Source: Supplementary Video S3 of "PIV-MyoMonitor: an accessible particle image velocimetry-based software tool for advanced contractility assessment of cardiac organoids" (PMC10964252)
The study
The authors write open-source software that measures contractility of cardiac models from ordinary videos. Particle image velocimetry compares image patterns in small windows between consecutive frames to calculate displacement velocity.

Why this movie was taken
It is an example of a software output in which a time-velocity graph is matched in time to the original video. Right: transmitted-light view of a cardiac organoid grown from human induced pluripotent stem cells; no fluorescent marker. The line (C2N3 or SCVI-111) and any treatment are not stated for this file. Left: processed mean velocity (µm/s) against time (s), already drawn in full. Red circles mark points called contraction peaks, green circles relaxation peaks, blue circles start and end points; numbers label the peaks. A green vertical bar marks the current time. The axes show no readable values; the frame interval and scale bar length are not known.

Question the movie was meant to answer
Does the organoid visibly move when the bar reaches each marked peak, and where and in which direction?

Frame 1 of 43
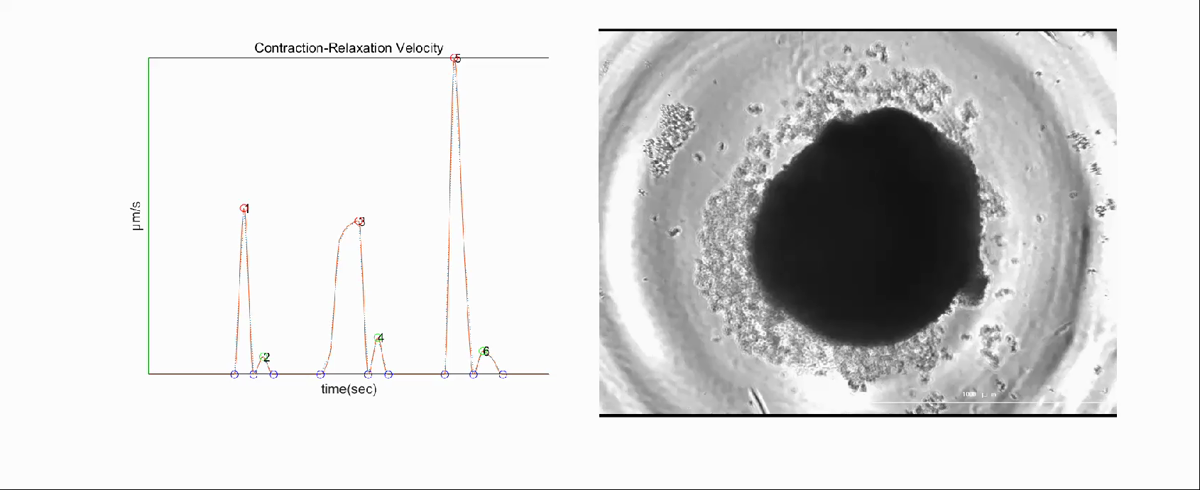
The system is a cardiac organoid, a packed ball of cells grown from human induced pluripotent stem cells. It is so thick that it blocks transmitted light, so only its lobed rim and a small side bud can reveal movement. The granular halo around it is probably shed or dead cells and debris, lying loose in what looks like a rounded well; it could be dragged passively by a beat.

In such tissue generally, spontaneously active cardiomyocytes depolarise and gap junctions pass the action potential to their neighbours. Calcium entry and store release then let myosin pull on actin, and the tissue relaxes as calcium is pumped away. Each beat should therefore give two bursts of speed, shortening and then recoil, with near-stillness at rest and briefly at full contraction.

The pre-drawn trace marks three such pairs, each with a large contraction peak and a much smaller relaxation peak. The test is whether the rim really moves at those times, since velocity alone shows neither direction nor force.

The organoid is now presumably between beats: the time bar stands at the start, on the flat baseline well before peak 1. One still image cannot confirm rest, but it gives the reference outline.

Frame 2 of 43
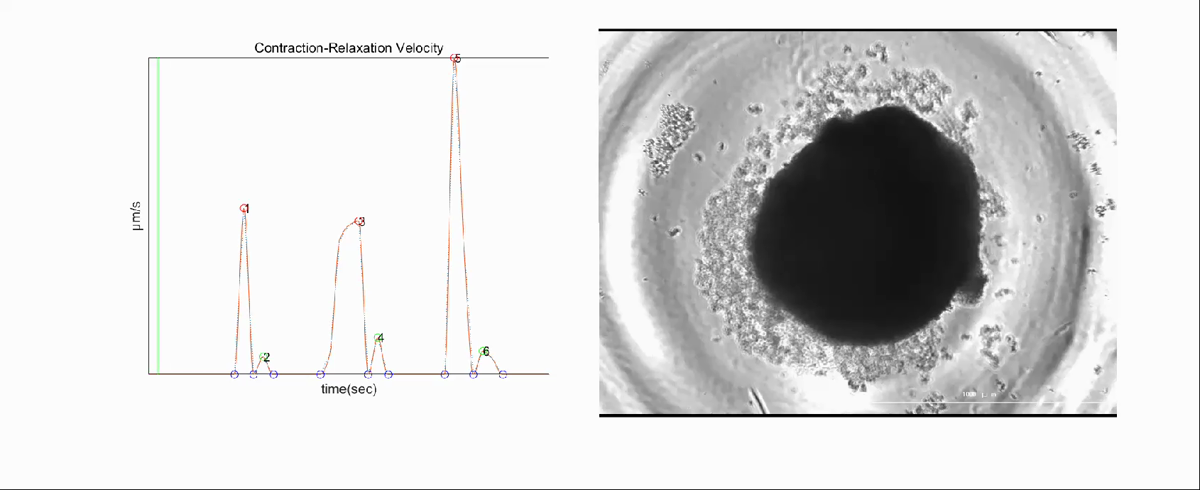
The organoid shifts as a whole by a small but clear step. The crest of its upper lobe moves outward by about 1.5% of the organoid's radius, the flank beyond the notch follows it outward more weakly, and the lower rim retreats by about 1% while the side bud rises slightly with it. The loose cells around it hold position, which argues against drift of the whole view.

One edge moving out while the opposite edge moves in is a tilt or sideways shift of the mass rather than an even squeeze. Either of two processes could drive it: cardiomyocytes on one side starting to shorten and pulling the ball over, or stretched tissue returning to its resting position at the end of a beat that began before the recording. A single step cannot separate them; a contraction should reverse, whereas the end of a relaxation should simply settle.

The time bar has moved only a little along the flat baseline, so a zero in this processed trace does not mean that the tissue is still. The first frame should therefore not be used as a resting outline.

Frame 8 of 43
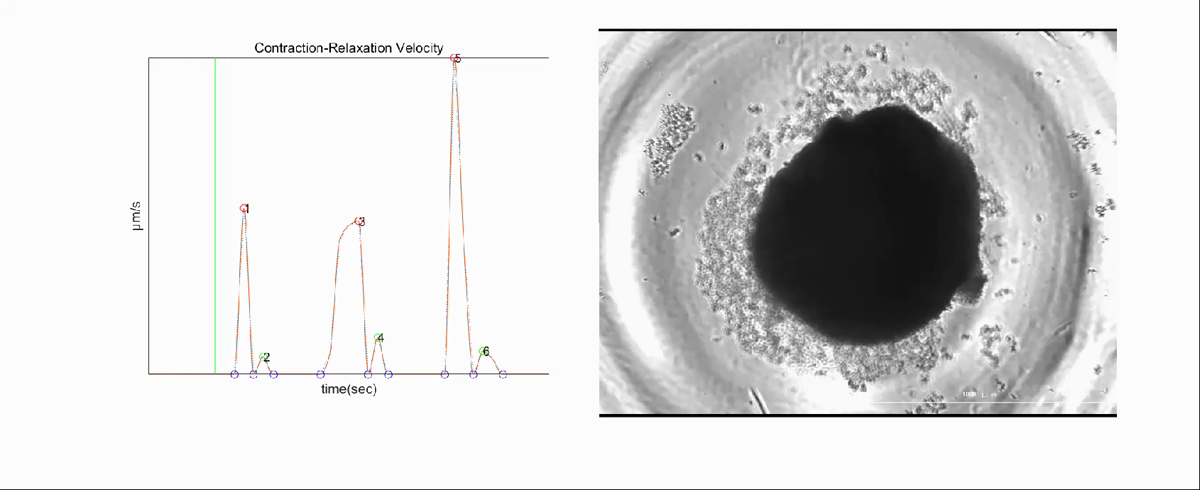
The organoid settles into rest between beats. After the step at the last note, the outline creeps on in the same direction by less than half a percent of its radius, slows, and is steady by now, while the loose cells around it stay put. The time bar crosses flat baseline and stops shortly before the start of peak 1, so near-stillness and zero velocity agree.

The earlier shift never reversed; it decayed. That fits the tail of a relaxation, in which viscoelastic tissue returns ever more slowly to its resting shape, better than a new contraction. The recording therefore probably began just after an unseen beat.

The quiet stretch lasts longer than the whole first marked beat, from the start of its contraction to the end of its relaxation, so the tissue is unlikely to be paused at full contraction. Probably most cardiomyocytes are in diastole, with cytosolic calcium low and few myosin heads pulling, while any pacemaker-like cells drift toward threshold; none of this electrical or calcium activity is visible. The present outline is the better resting reference for peak 1.

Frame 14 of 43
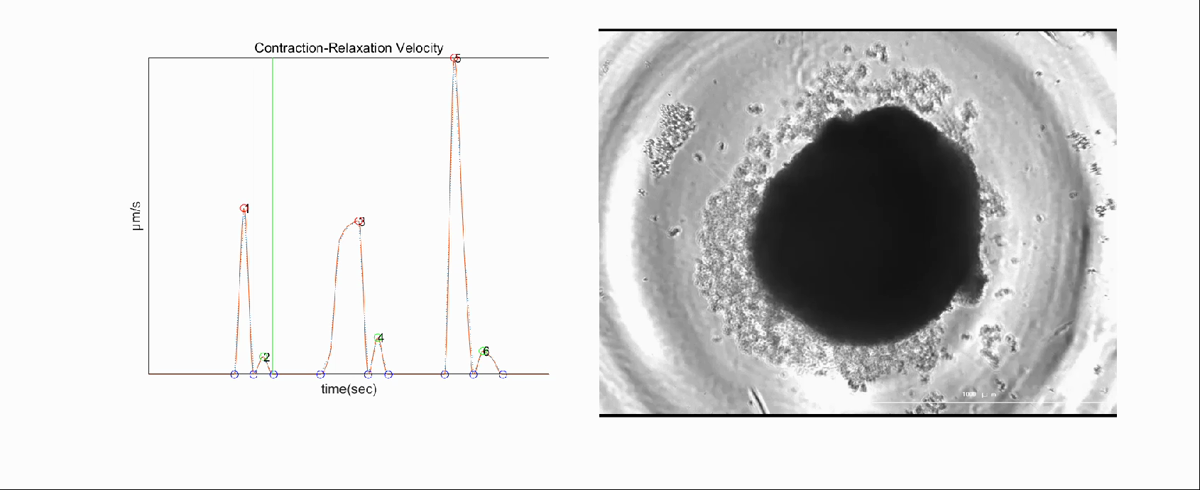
The organoid completes its first marked beat, which is small but visible. Just as the time bar reaches the start of peak 1, at frame 10, the crest and the flank beyond the notch step outward by about 1% of the radius and the lower rim retreats by about half as much. The same shape stands at peak 1 itself. One step later the crest has dropped back while the flank beyond the notch bulges a little further out, and by now the outline is close to rest. The loose cells stay put.

Out and back in sequence is what a beat should give. Probably a group of cardiomyocytes shortens and tilts or shifts the loosely held ball, and tension is then lost as calcium is cleared. The tissue swings sideways on the way back instead of retracing its path.

The outward step happens while the trace still reads zero, and the reading at peak 1 is followed by recoil. If each reading describes the coming step, as the companion velocity map (Video2) indicates, "contraction" peak 1 marks relaxation of the tissue, and small relaxation peak 2 only the last settling. The shortening itself was probably too small to survive processing. With so few images per beat, full contraction may have fallen between two of them, so the small excursion does not show a weak beat.

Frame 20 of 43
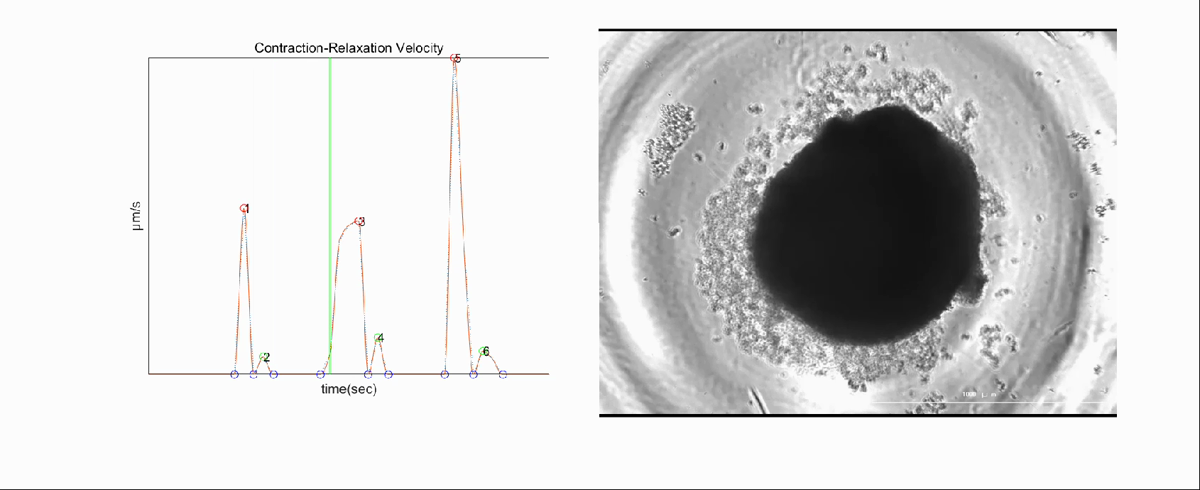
The organoid makes a last small settling step after its first beat and then rests until the start of the second. Within one step of the previous note the outline shifts by less than half a percent of its radius; after that the crest, flanks, lower rim and side bud keep their place, and the loose cells stay put. The time bar crosses flat baseline and stops at the foot of the rise toward peak 3. Stillness and zero velocity agree, and the return to the earlier resting outline fits diastole rather than a held contraction.

The velocity at this first step is only a small fraction of peak 3 and probably describes the movement still to come, so no displacement is expected yet. The broad shoulder ahead could mean that cardiomyocytes are recruited gradually, by slow or patchy conduction through gap junctions. The trace is a poor witness for that, since it averages over the opaque core, where there is no texture to track. Movement of the rim over the next steps is the better test.

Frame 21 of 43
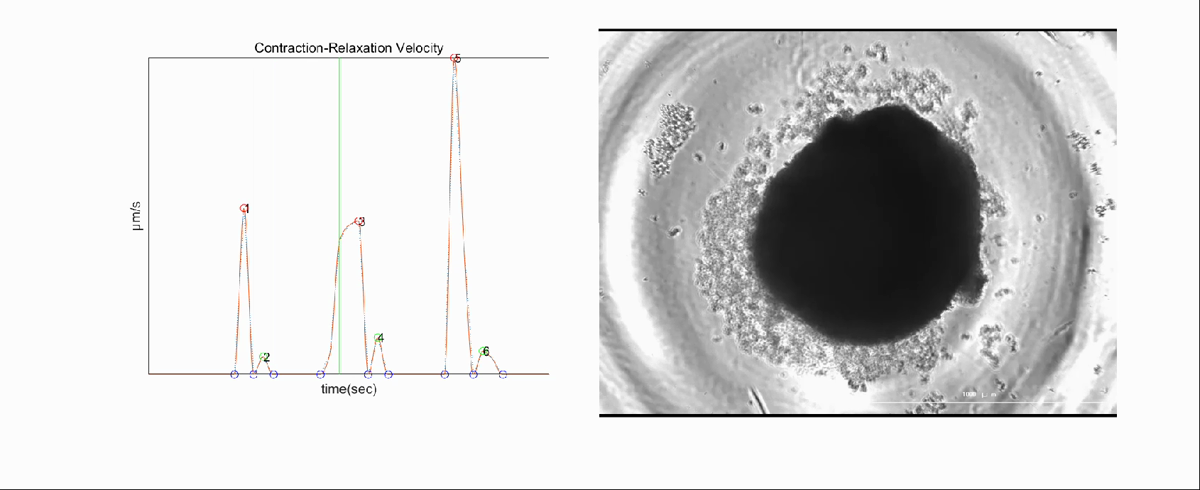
The organoid is well into its second marked beat according to the trace, yet its cells have barely moved the rim. The whole outline leans away from the notch side, toward the side with the bud, by about a third of a percent of the radius; nearby loose cells are hardly touched. The time bar meanwhile has climbed from near the foot of the rise to the shoulder, at most of peak 3's height.

This lean is much smaller than the first beat's excursion and goes sideways rather than toward the crest, so it is probably slow creep or the faintest beginning of activation, not the main shortening. The low reading at the previous time point fits this small step, and the high reading now should then describe the step to come, as it did at peak 1.

Gradual recruitment of cells through gap junctions stays a guess, since no region of the rim clearly moves before another. The next frame decides whether a real contraction stands behind the shoulder.

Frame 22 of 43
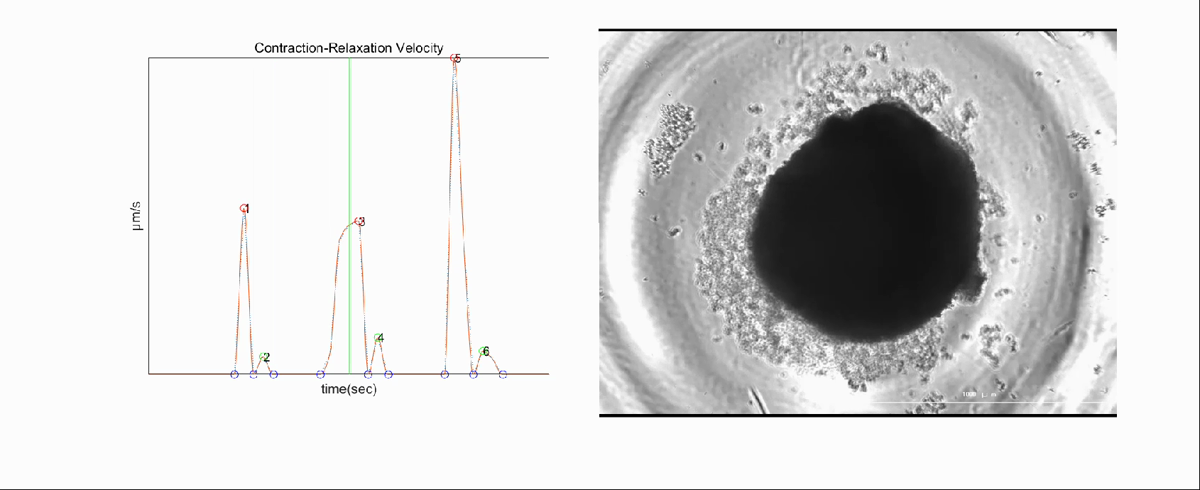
The organoid contracts in one step as the time bar nears peak 3. The crest and the flank beyond the notch move outward by about 3% of the radius, leaving a thinner, less opaque fringe on the crest's far side. The lower rim retreats by a little over 2%, the flank on the bud's side moves in by about 1%, and the bud shifts the same way as the lower rim. Neighbouring loose cells hardly move, so this is tissue movement rather than drift of the view.

This is not an even squeeze: two sides go out while the opposite two go in, and the projected area falls by less than 1%. Probably one group of cardiomyocytes shortens and pulls or tilts the loosely anchored mass; the fringe would fit a slight roll in depth. A slight stretch along one axis adds to the shift, so the ball also changes shape.

The direction is the same as in the first beat, about three times as far, which suggests the same cells are pulling. Movement directly after a high reading again supports the idea that each reading describes the coming step. Recoil to the resting outline would complete the case for a beat.

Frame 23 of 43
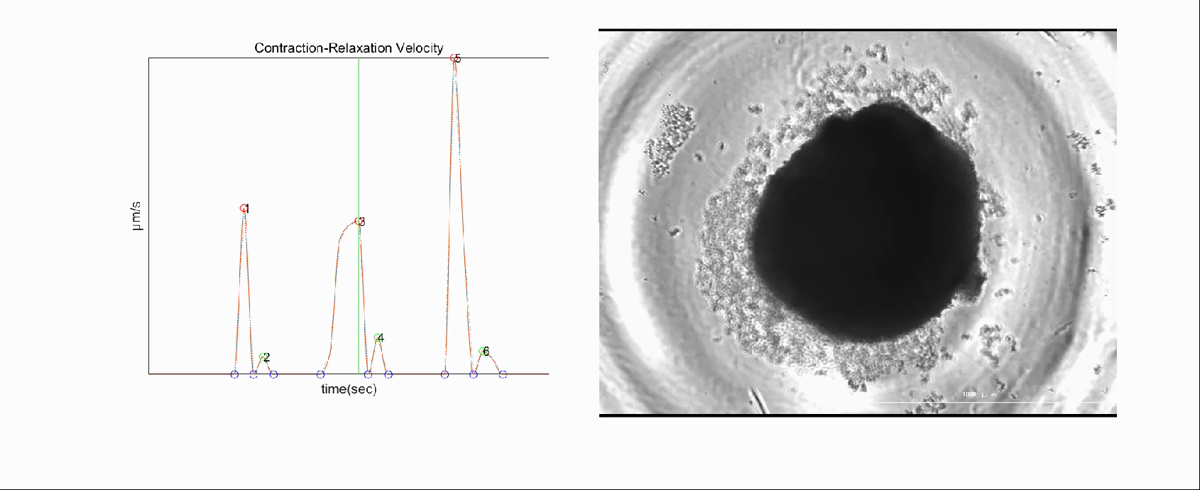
The organoid still has its contracted shape as the time bar reaches peak 3, the fastest point marked for this beat. Crest, flanks, lower rim and bud match the previous frame within image noise, and no recoil has begun. The cardiomyocytes may be holding tension with calcium still high, but this image is probably a repeat of the last one; pairs of matching frames recur in this recording, even in mid-beat. The pause therefore cannot be taken as a measured plateau.

The reading one step ago was almost as high as peak 3, yet no edge moved. The companion velocity map (Video2) places most of that speed inside the opaque core, where there is no texture to follow, so it is probably matching error rather than hidden shortening. That keeps the idea that readings describe the coming step, and it explains the broad top of peak 3 without gradual recruitment of cells.

If so, the reading at peak 3 belongs to the movement about to come. Return of the crest and lower rim would support a real beat; if they stay put, a passive shift becomes more likely.

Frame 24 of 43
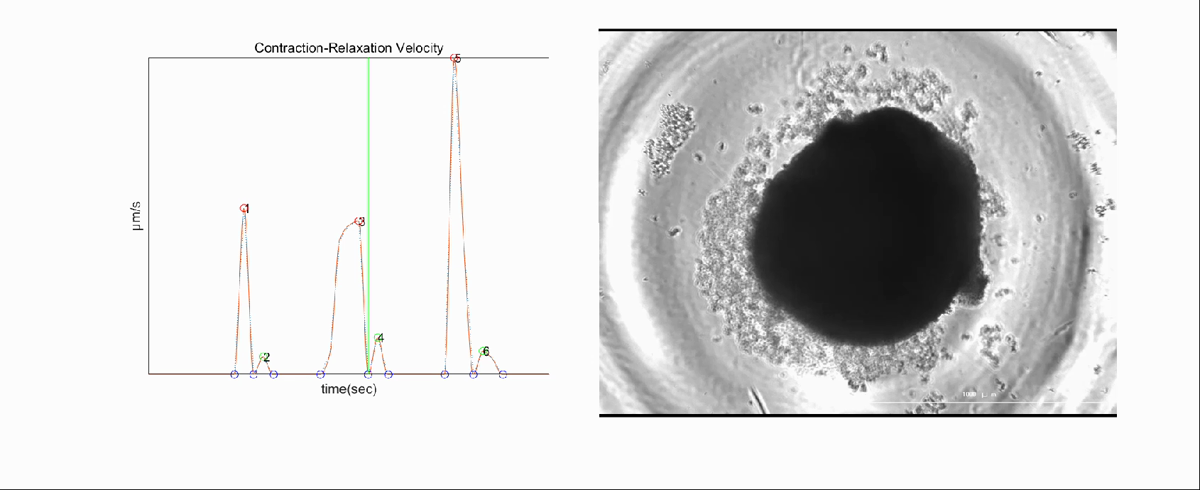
The organoid recoils in one step and swings past its resting position. The crest drops inward and away from the notch until it lies about 1.5% of the radius inside its resting line; its thin fringe gives way to a sharp dark edge. The lower rim moves out to about 1% beyond rest, the side bud shifts back with it, and the two flanks return. Neighbouring loose cells stay almost put, so the tissue itself moved. Out, then back along the opposite direction is the sequence expected of a beat, which makes a passive shift unlikely. Probably calcium fell, myosin released actin and stretched tissue sprang back, although none of this is visible.

The swing past rest fits the elastic recoil of a loosely held mass; active pulling by a second group of cells could look similar. This outline almost matches the first frame, which supports the idea that the recording opened just after an unseen beat.

The main recoil is over as the time bar reaches zero velocity, before relaxation peak 4. "Contraction" peak 3 therefore marks recoil, and the shoulder before it marked shortening. Peak 4 can report only what is left, so its small size says little about how fast the tissue relaxes.

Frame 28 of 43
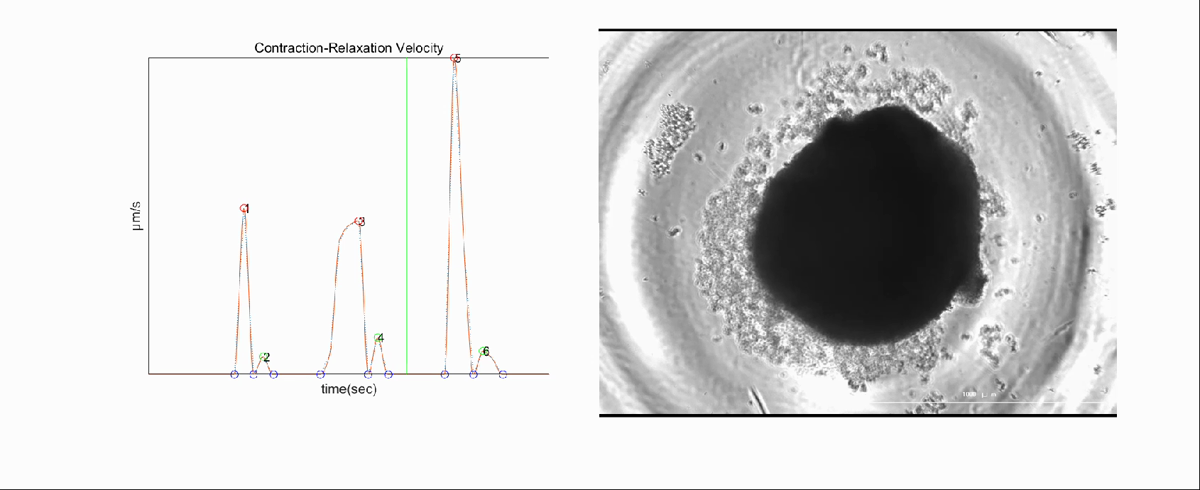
The organoid finishes its second marked beat by easing back from its overshoot and then goes quiet. As the time bar moves from relaxation peak 4 to the end of that relaxation, the crest rises outward by about 1% of the radius and the lower rim draws in by about half a percent or more, with the side bud following slightly. Smaller creep continues onto the flat baseline and dies away, while neighbouring loose cells stay put.

Crest and lower rim move together, so the whole ball swings back toward its resting place. Its direction is opposite to the preceding recoil. Probably the elastic tissue overshot as the cardiomyocytes released tension and now returns, slowed by its own viscosity; a weak second contraction is less likely, because the outline stops at the resting line instead of passing it. The frame 1 to 2 step had the same direction and nearly the same size, so that too was probably settling after a beat.

The movement follows the peak 4 reading by one step, which supports readings describing the coming step. Peak 4 therefore reports the return from overshoot, not the main relaxation.

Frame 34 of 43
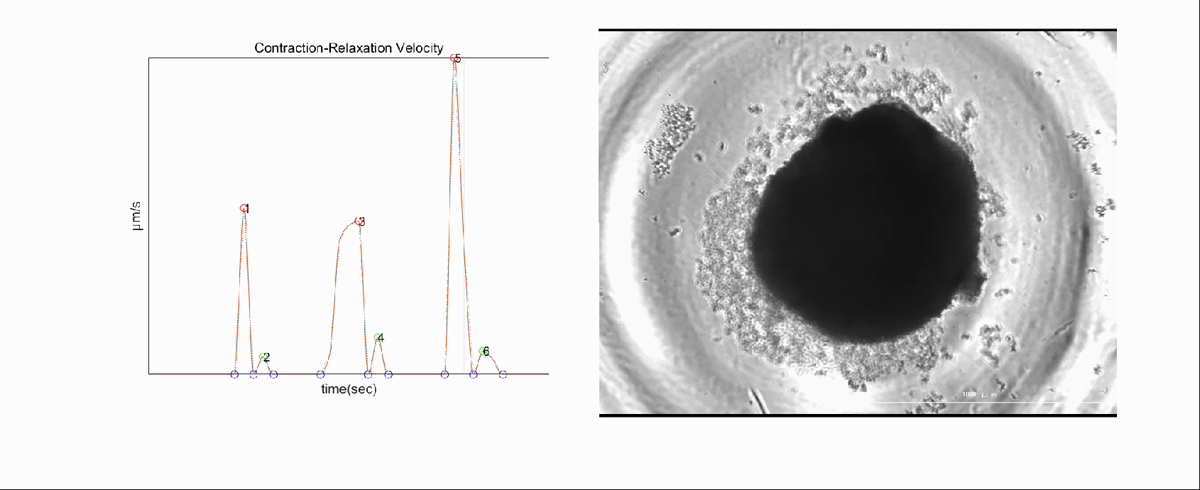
The organoid rests through the gap and then contracts in one abrupt step in its third marked beat. Its outline holds while the time bar crosses flat baseline and even when it reaches peak 5, although that image is probably a repeat of the one before. One step later, with the bar on the falling side of that peak, the crest and the flank beyond the notch bulge outward by about 2 to 2.5% of the radius, with a thin, less opaque fringe, and the lower rim retreats by about 1.5%. The flank on the bud's side moves in slightly, and the surrounding loose cells hardly move.

This repeats the deformation at frame 22 and begins 12 steps after it, as that one began 12 steps after frame 10. Probably one pacemaker drives the beats and the same cardiomyocytes shorten each time, pulling or tilting the mass rather than squeezing it evenly. A slight roll in depth could still explain the fringe.

The movement directly after the peak 5 reading again supports readings describing the coming step, so peak 5 fits shortening, unlike peaks 1 and 3, which mark recoil. Its greater height does not mean a stronger beat: the rim moves less than in the second beat, and the companion velocity map (Video2) places most of the extra speed in the untextured core. Recoil has yet to appear.

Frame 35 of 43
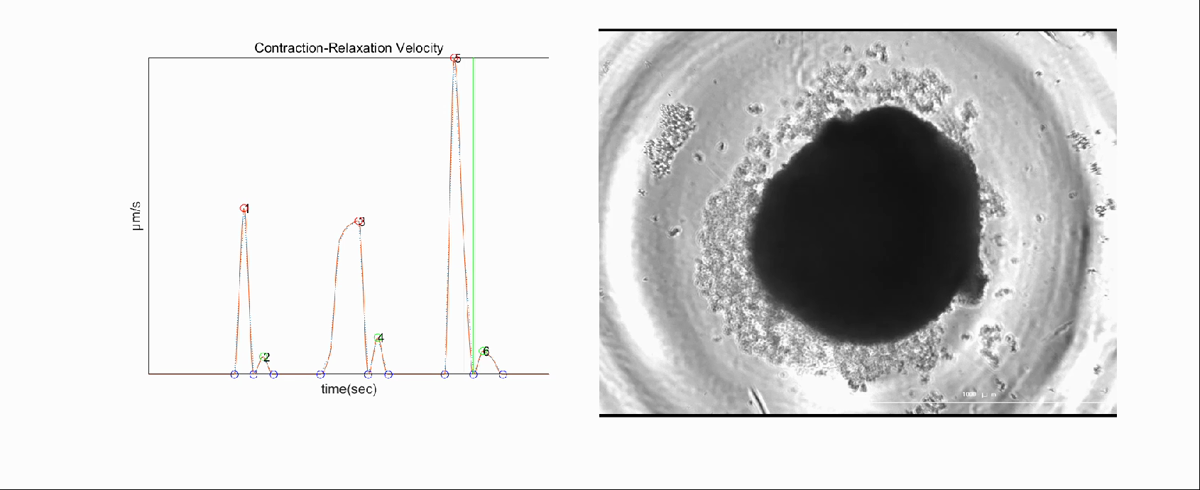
The organoid is relaxing from its third contraction, but the recoil is not finished. In one step the crest drops back to its resting line, its thin fringe is replaced by a sharp dark edge, and the side bud returns. The lower rim moves out only part of the way, and the flank beyond the notch still bulges by about 1.5% of the radius. Loose cells stay put. Probably cardiomyocytes are losing tension as calcium is cleared and stretched tissue springs back.

This shape is close to the one during the first beat's recoil (frame 12) and differs from the overshot shape at frame 24. The ball probably swings sideways as it comes back, and different beats have been caught at different phases of the same swing. That strengthens the case for a repeated beat with the same mechanics.

The contracted shape appears in one frame here and in two in the second beat, but with a repeated image in that pair the difference says nothing about how long contraction lasts.

The time bar reaches zero before relaxation peak 6, so the stretch labelled contraction again contains both shortening and most of the recoil. Peak 6 should report the rest of the return.

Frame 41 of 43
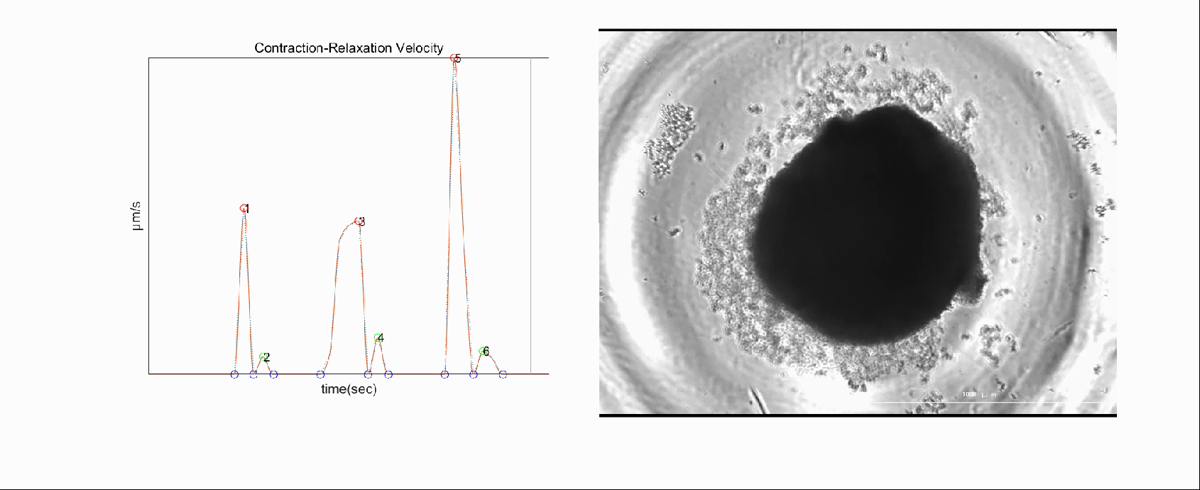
The organoid completes its third relaxation and goes into rest, with no new contraction. As the time bar passes peak 6, the flank beyond the notch comes in by about 1.5% of the radius and the lower rim moves out by about 1%, while the crest dips slightly inside its resting line and recovers one step later. The outline then holds apart from faint creep, and neighbouring loose cells stay put.

Peak 6 therefore reports the last part of the sideways return, not the main relaxation, which had already happened. The crest's slight dip fits a small overshoot like the one in the second beat, but the full swing may have fallen between images. Calcium is probably low again, leaving passive tissue stiffness to set the outline.

This rest fits the beat rhythm. The three outward steps, at frames 10, 22 and 34, are 12 steps apart each time, and the present frame comes only seven after the last, so a regular pacemaker would not fire again before the recording ends. Two equal intervals suggest regularity but are too few to establish it.

